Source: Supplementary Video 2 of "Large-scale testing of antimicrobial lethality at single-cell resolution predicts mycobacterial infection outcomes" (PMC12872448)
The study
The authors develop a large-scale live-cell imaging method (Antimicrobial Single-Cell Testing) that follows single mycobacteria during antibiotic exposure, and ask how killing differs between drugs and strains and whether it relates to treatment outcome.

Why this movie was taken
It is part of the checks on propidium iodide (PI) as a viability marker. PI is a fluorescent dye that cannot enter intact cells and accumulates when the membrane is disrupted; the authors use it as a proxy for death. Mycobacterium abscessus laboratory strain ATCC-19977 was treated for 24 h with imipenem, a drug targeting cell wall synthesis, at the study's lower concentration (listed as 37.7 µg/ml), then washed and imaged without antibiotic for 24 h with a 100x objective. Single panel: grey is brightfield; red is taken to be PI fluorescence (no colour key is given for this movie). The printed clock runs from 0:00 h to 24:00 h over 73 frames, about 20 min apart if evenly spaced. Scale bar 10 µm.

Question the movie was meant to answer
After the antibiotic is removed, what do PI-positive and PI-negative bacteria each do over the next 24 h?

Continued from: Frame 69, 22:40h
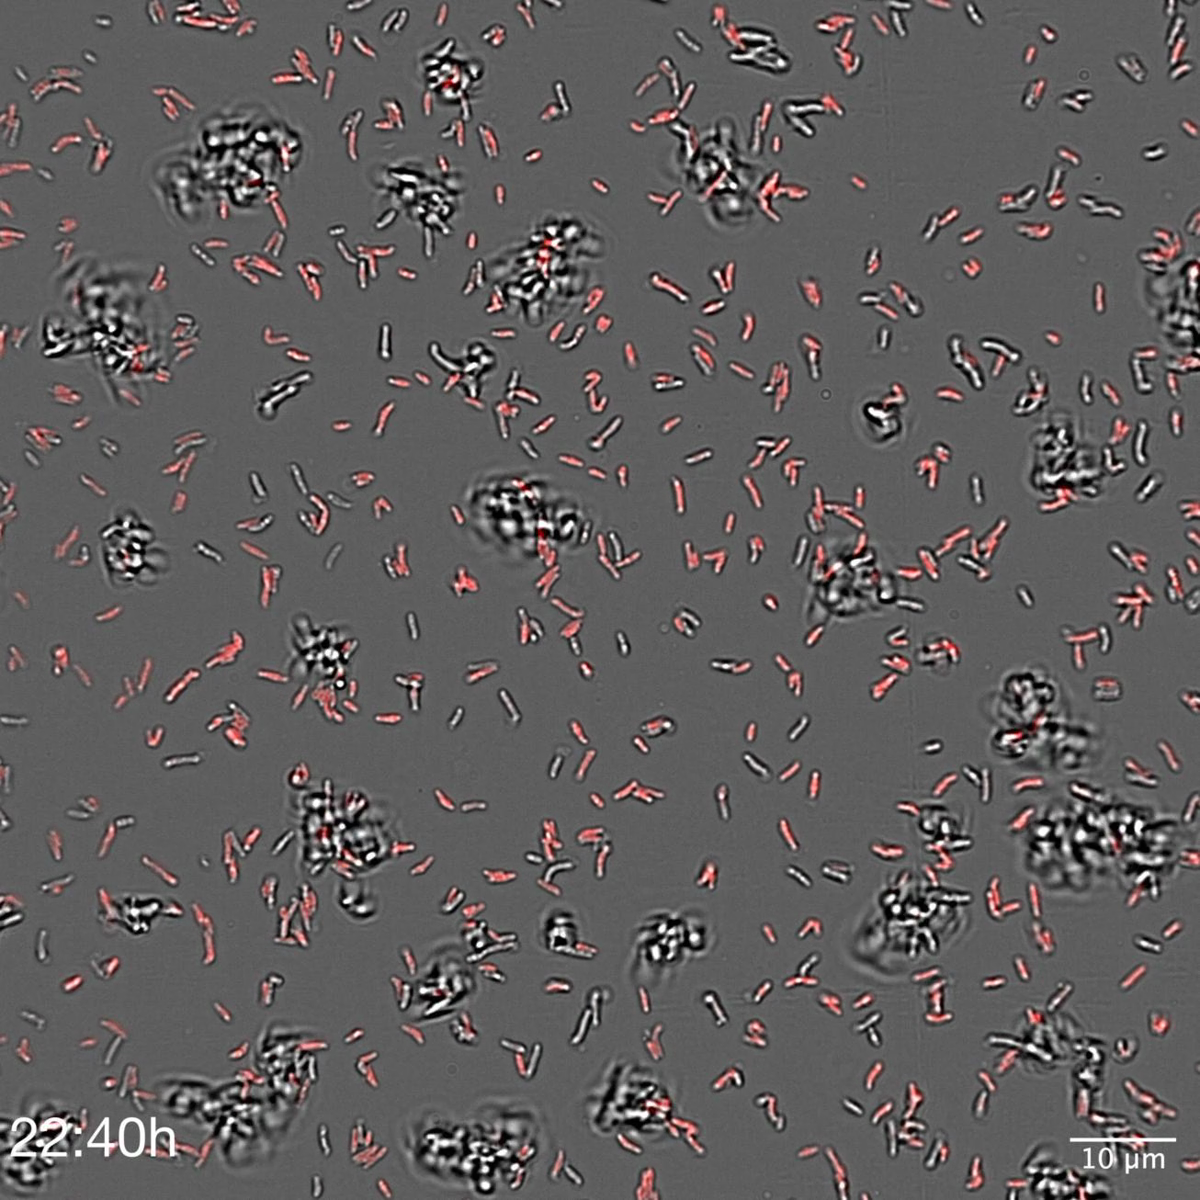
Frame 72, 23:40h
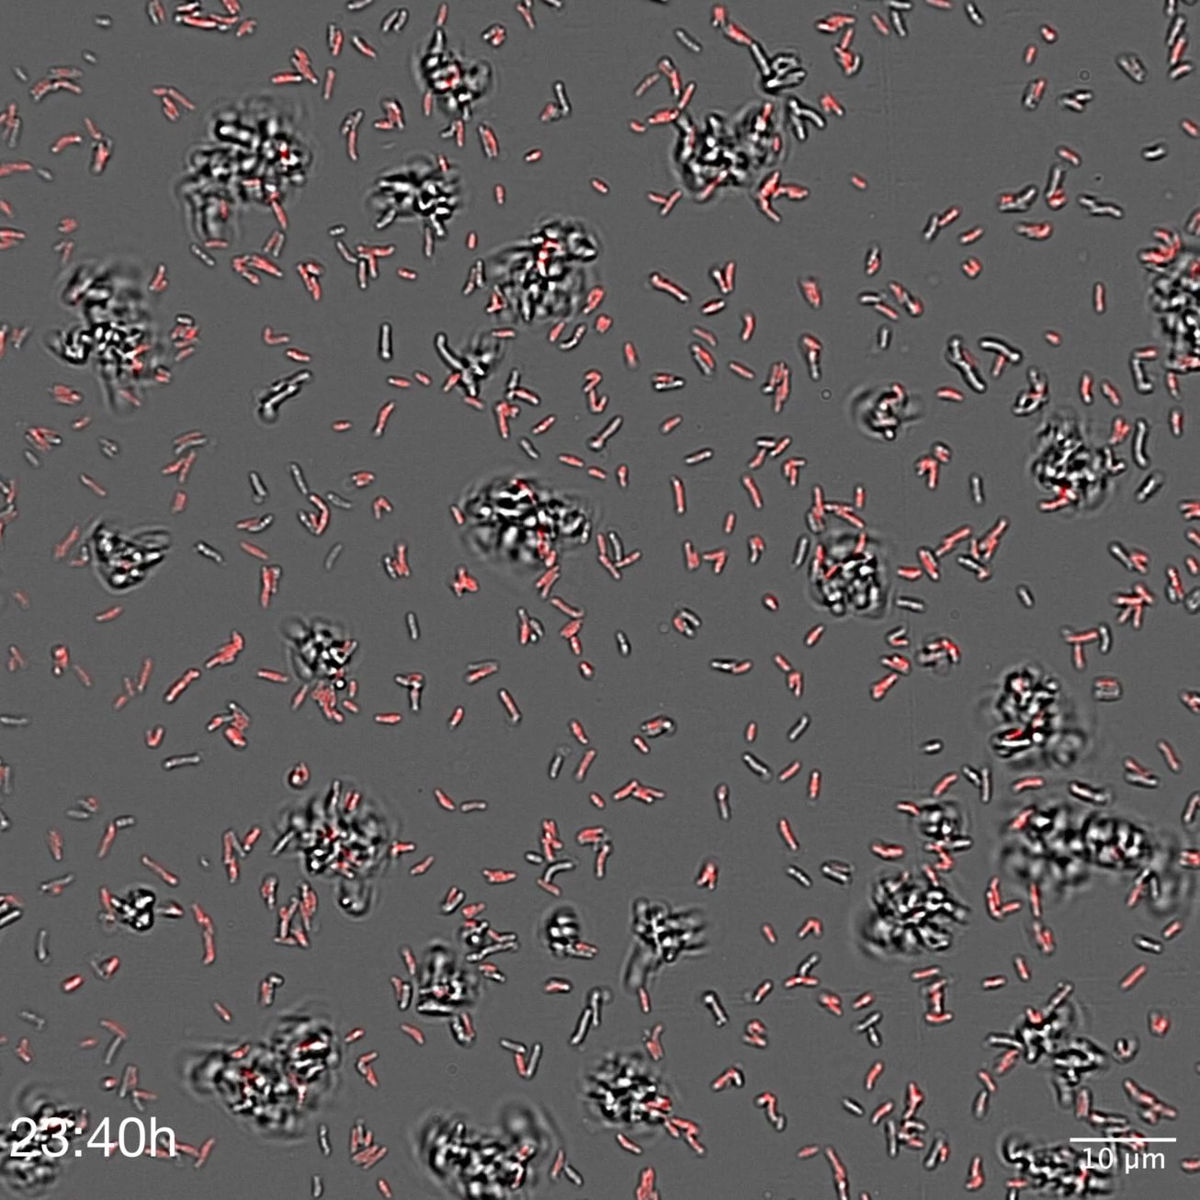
Microcolonies grown from survivors keep repacking, and stained cells outside them act as fixed landmarks. The colony right of centre shifts over and away from several PI-positive rods at its edge that hold their positions and lengths; their signal is only masked or sharpened as the living cells roll across them, so it is no evidence of new deaths. The same colony lifts an unstained arm away from a stained rod, which stays put unchanged. The colony below and to its right keeps the PI spot first seen at 21:40 h, which brightens into a streak by 23:40 h. Two hours of persistence favours a cell that really has failed or lies stably exposed, but the two cannot be separated.

The kinked chain at upper right of centre, a V at 22:40 h, spreads into three arms by 23:00 h and parts from the stained rod, as expected after a further division. A compact group at the left edge narrows by 23:00 h, then fans into a V after 23:20 h, a sudden release consistent with attached sisters slipping apart or toppling. The top-edge lineage swings out an arm from its parallel bundle.

A few more single PI-negative rods appear newly stained without changing shape, so delayed failure seems to continue almost a day after washout. No isolated PI-positive rod visibly grows.

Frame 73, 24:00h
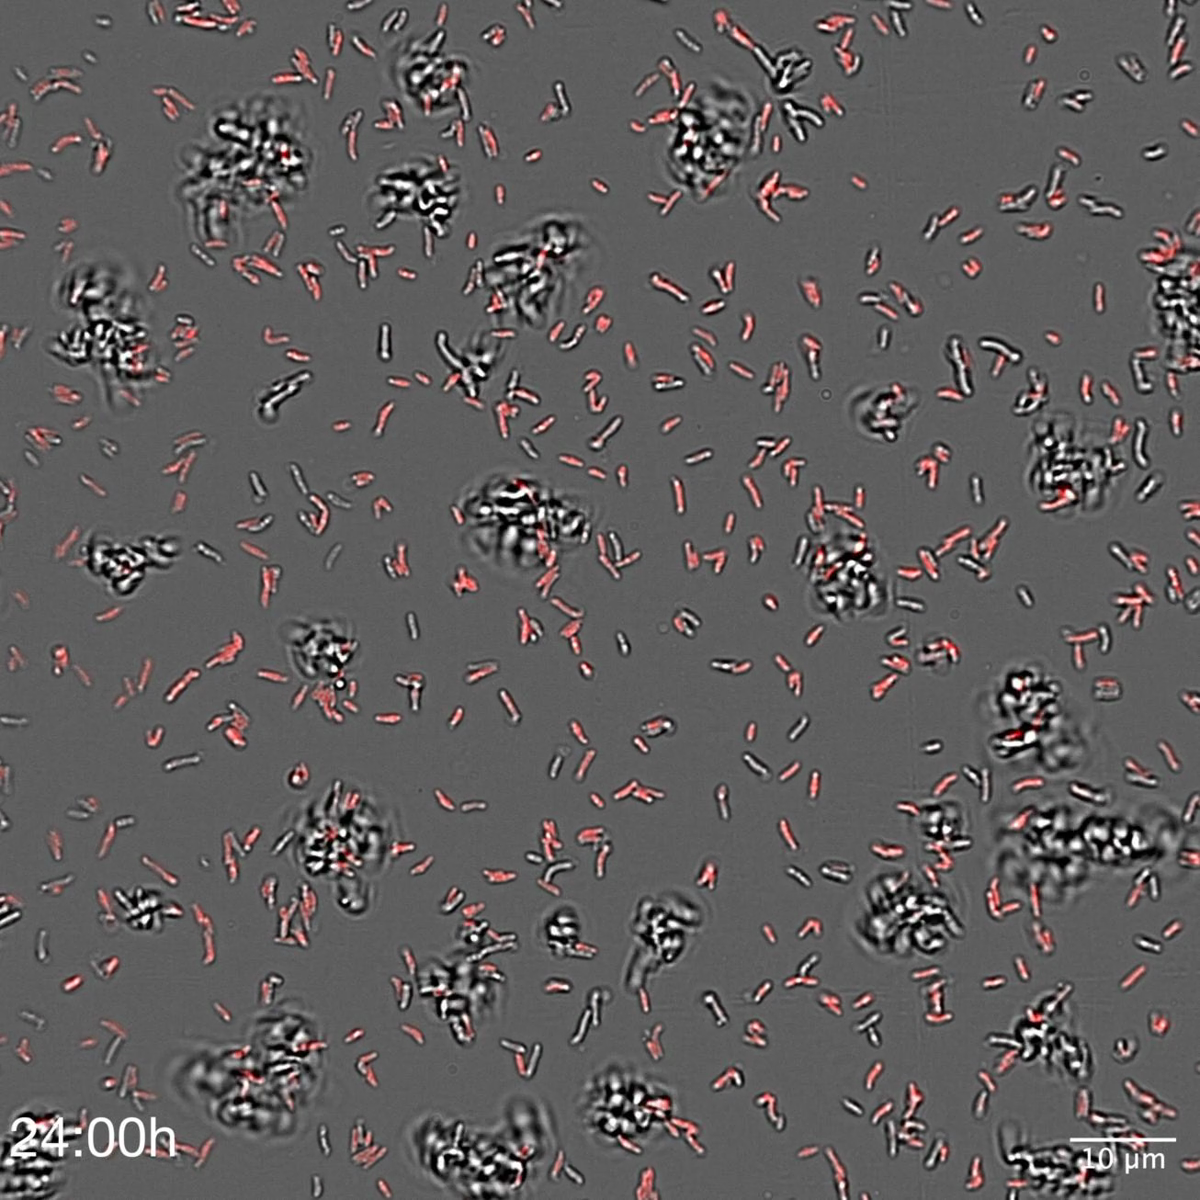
Microcolonies founded by survivors are still repacking as the day ends. In the last 20 min the lower-centre pile topples from an upright bundle into a broad one that reaches the small cluster beside it, and the V near the left edge closes into a narrow, sideways bundle. Both moves are too fast for elongation, so they are probably slips between attached sisters. PI shrinks in the core of the upper-central colony as it turns, which fits buried stained cells moving out of focus. The streak in the colony at lower right persists, its cause still unresolved.

Over 24 h, PI-negative rods took three paths. Of about 47 well-isolated rods that were clearly dark at washout, 4 founded microcolonies and 1 lengthened slowly, 21 stained, and 21 did neither, perhaps dormant or dying. Staining came fastest in the first 3 h and then went on steadily to the end. No isolated PI-positive rod visibly grew. In this movie, then, PI uptake marks cells that do not recover, but a single early reading underestimates eventual loss, and PI exclusion does not prove viability.

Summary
*Mycobacterium abscessus* must crosslink new peptidoglycan to elongate and divide, and imipenem blocks that step. After 24 h of drug, the population was already split at 0:00 h: about a third of isolated rods, perhaps 40% overall, had taken up PI, reporting membrane failure, while neighbours excluded it.

After washout, PI-negative rods stained fastest in the first 3 h, then at a lower but steady pace to the end, usually without losing rod shape. They probably carried unrepaired envelope damage.

A minority of PI-negative cells regained growth after unequal lags. A rod near the centre lengthened from the first hour and folded at mid-cell, as in V-snapping, by 3:20 h. An isolated rod was clearly longer by 6 h, showed separate pole ends at its vertex by 13:00 h and was a compact microcolony by 21:20 h. Others began lengthening only at about 10 h or 15-16 h. New wall appeared at the poles, sometimes at an angle to the old rod. By 24:00 h, survivors had founded many microcolonies, which piled up and abruptly refolded, probably because sisters stayed attached. Many single PI-negative rods remained static.

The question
PI-positive bacteria kept their size and shape and were at most pushed aside; none of 22 well-isolated ones grew. PI-negative bacteria took three paths: of about 47 well-isolated dark rods, 4 founded microcolonies and 1 lengthened slowly, 21 stained later, and 21 did neither.

The movie answers this partly. It is clear for isolated cells: comparing 0:00, 9:00, 18:00 and 24:00 h shows persistent stained rods, late staining, and isolated PI-negative rods becoming microcolonies. It is unclear inside piles, where overlap and focus (which drifts and is reset at 16:00 and 20:00 h) hide individual fates, and static PI-negative rods could be dormant or dying. It supports PI as a marker of non-recovery here, but PI exclusion does not prove viability.

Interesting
1. Membranes fail many hours after washout, usually without bursting, and among isolated cells this was about as common as doing nothing. It could reflect irreparable walls, persistently bound drug or slow dye entry. The delay is clear, its cause unknown. Compare untreated controls, add PI at different times, and label active transpeptidases with a fluorescent carbapenem.

2. Adjacent rods, some in V-shaped groups and probably sisters, can differ in fate: near the centre one rod regrew at once while the rod touching it stained from about 6:40 h. Lag among survivors ranged from almost none to 15-16 h. Pole age or cell-cycle stage during exposure might set fate. The variation is clear, but kinship is inferred. Track lineages before, during and after treatment with a pole-growth label, and test whether static rods have ATP or membrane potential.

3. Recovered colonies stay clumped and repack suddenly, perhaps because surface lipids or incomplete separation hold sisters together. I am confident about the clumping, less about stored strain, since toppling also fits. Compare glycopeptidolipid-rich smooth and rough variants, alongside untreated cells, using fast three-dimensional imaging.

